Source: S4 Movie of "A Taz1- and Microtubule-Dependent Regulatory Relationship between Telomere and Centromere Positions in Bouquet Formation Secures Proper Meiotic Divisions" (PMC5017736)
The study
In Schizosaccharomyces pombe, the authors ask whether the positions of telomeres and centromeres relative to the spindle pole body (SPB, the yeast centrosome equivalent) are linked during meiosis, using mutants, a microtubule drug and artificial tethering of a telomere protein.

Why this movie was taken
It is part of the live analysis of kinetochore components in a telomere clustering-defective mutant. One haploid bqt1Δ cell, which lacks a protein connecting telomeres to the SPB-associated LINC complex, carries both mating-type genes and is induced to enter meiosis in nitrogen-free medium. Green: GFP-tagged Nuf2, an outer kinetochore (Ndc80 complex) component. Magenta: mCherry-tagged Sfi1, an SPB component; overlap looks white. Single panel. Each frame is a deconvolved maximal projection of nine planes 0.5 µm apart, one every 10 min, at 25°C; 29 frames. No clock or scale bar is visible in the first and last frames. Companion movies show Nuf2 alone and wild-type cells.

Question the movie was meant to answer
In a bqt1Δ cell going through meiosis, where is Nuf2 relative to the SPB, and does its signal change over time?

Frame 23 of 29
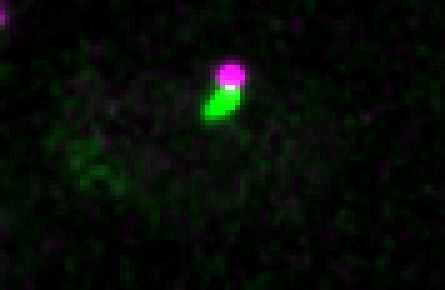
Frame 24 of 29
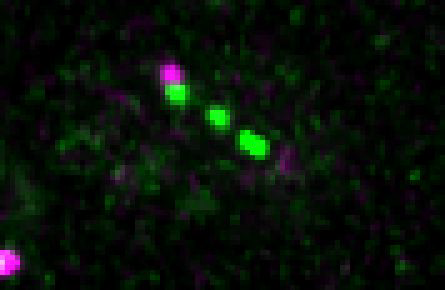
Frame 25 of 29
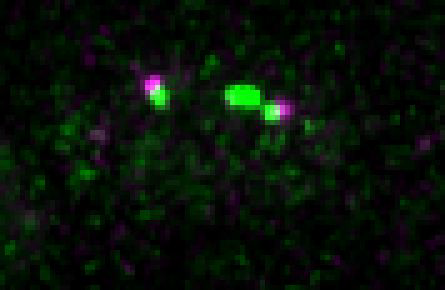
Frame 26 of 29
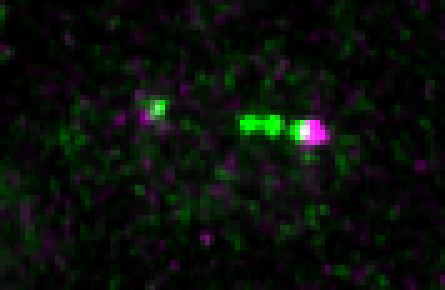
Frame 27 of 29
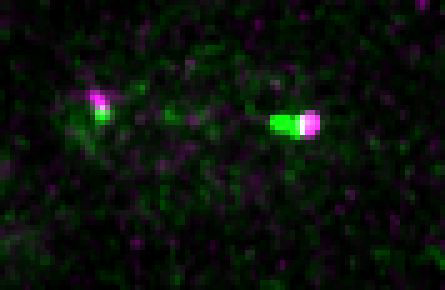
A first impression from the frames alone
Probably four Nuf2 units on a spindle with only three chromosomes. Frame 26 resolves four Nuf2 bodies: one at the dim pole, two joined lobes in between and one at the bright pole. Frames 24 and 25 fit the same count, because each has two single bodies plus one long body that could be two merged units. A haploid fission yeast has three chromosomes. If sister kinetochores were fused, as is normal in meiosis I, at most three bodies should be seen. A fourth suggests that at least one sister pair has come apart while still on the meiosis I spindle. The notes treated the lobes as either two chromosomes or sisters, but counting all bodies favours at least one separated pair. Incomplete shedding of Nuf2 in prophase may have left that kinetochore unable to mono-orient; this link is a guess.

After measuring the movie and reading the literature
Four kinetochore dots in a three-chromosome meiotic cell
In one yeast cell expected to carry three chromosomes, four kinetochore dots appear on the first meiotic spindle; a pair of sister chromosomes coming apart is the likeliest reason, but no test here could show that, and the paper already measures this error with a better marker.

No test available here can show that sisters came apart in this cell. That would need one marked centromere, unclipped stacks and more cells. What can be shown is a count in a single bqt1Δ cell.

A haploid fission yeast has three chromosomes, so fused sister kinetochores should give at most three Nuf2 bodies at meiosis I. Frame 26 shows four. In frames 24 and 25 the long body is better described by two spots than one, while neighbouring single bodies gain little. Over whole frames the fourth spot improves the fit strongly and a fifth only slightly. The Nuf2-only movie S3 agrees but is the same cell.

The contrast with wild type is weaker than it first looks. The one wild-type cell shows three bodies of similar brightness and then a roughly two-to-one split. Its middle body in frame 25 is slightly long, however, and a fourth spot helps there too, though far less and without resolved lobes. The fourth body therefore cannot be credited to loss of Bqt1.

A split sister pair remains the likeliest cause, at about even odds, mainly because it is common in this setting. The paper finds equational segregation of centromere 2 in about 14% of bqt1Δ haploids and 7-8% of controls. If the chromosomes act alike, about a third and a fifth of cells would have a separated pair; that is my calculation. Sister centromeres also split transiently in ordinary meiosis I, more often without chiasmata.

Brightness does not confirm it. A split pair should give two half-bright bodies, and simulated images with clipping and ideal spots recovered that pattern. The three real frames give flatter, changing patterns. The faint body in frame 28 holds about one sixth of the Nuf2, as a lone sister should, but the smaller pole later holds about a quarter, between predictions. Bodies are clipped and the left pole is also dim in Sfi1. An extra chromosome, a stretched kinetochore or movement during the stack all remain possible. The strain is haploid by design, but this cell's ploidy was not measured.

The magenta image of frame 28 is a copy of frame 29's, so the apparent detachment of Nuf2 from the pole in frame 28 is not real.

Fig 5B prints frame 24 of this cell with three arrowheads. The wider conclusion, that failed telomere clustering weakens mono-orientation through incomplete kinetochore disassembly, is the paper's own. What is left is one possible live example; the proposed cause in this cell is untested.

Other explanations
1. A fourth whole kinetochore (extra chromosome): about 0.17. For: shares of .17-.34 in frames 24-26 are nearer equal than 1:1:2:2, and later pole shares (.24-.27) are near 1:3. Against: the Fig 5 strain is listed as h- with an added mat-P (SKK48-17B), haploid by design; extra chromosomes are expected to be rare; frame 28 (.27/.16/.57) fits .25/.25/.50 poorly. Ploidy of this cell was not measured.
2. One kinetochore stretched or attached to both poles, or a Nuf2 fragment, without sister separation: about 0.18. For: the lobes are joined in frames 24-26. Against: each is as bright as a whole neighbour; about 0.5 um apart in frame 26. Not excluded.
3. Movement during the nine-plane stack making one body appear twice: about 0.10. For: centromeres oscillate in metaphase I. Against: it would need to happen in three successive stacks.
4. Deconvolution or compression splitting one body: about 0.03. Against: gaps of 2.9-4.6 native pixels; single bodies in the same frames stay single.
5. Diploid cell with hidden bodies: about 0.02. No evidence for it.

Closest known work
Nearest: PMC5017736 (source, opened): same mutant and haploid meiosis, equational segregation of tagged cen2, over 60 cells per experiment. Left as new: only that this one cell has four Nuf2 bodies at frames 24-26.
PMC8061696 (opened, passages): transient sister centromere splitting at meiosis I in about 3 s images, more in chiasma-lacking rec12Δ; equational segregation frequent in sgo1Δ haploids but very rare in sgo1+ cells. Tagged cen2, not bqt1Δ.
PMC8003821 (review, opened, passages): sister centromeres split on bi-orientation in fission yeast meiosis I.
PMC1899494 (review, opened, passages): Nuf2 loss in prophase and its suggested role in the monopolar kinetochore.
PMC5674143 (opened, passages): cites bouquet loss as impairing meiotic centromeres; no body counts.
PMC10917647 (search abstract only, not opened): cohesin phosphorylation and mono-orientation.
PMC7682571 (tried, not in the open collection, unread).

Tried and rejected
Nuf2 brightness as a way to tell split sisters from a fourth chromosome: clipped pixels, and a left pole also dim in Sfi1 in frames 26, 28 and 29, leave it open. Its accuracy is limited: wild-type shares for the lesser body run from .32 to .35 in six frames but .43 in frame 30.
Wild type as a clean three-body control: weakened by its slightly long middle body.
Nuf2 detached from its pole in frame 28: rejected, magenta copied.
S3 as a repeat: rejected, same cell.
The 2011 chiasmata paper: not returned by search.

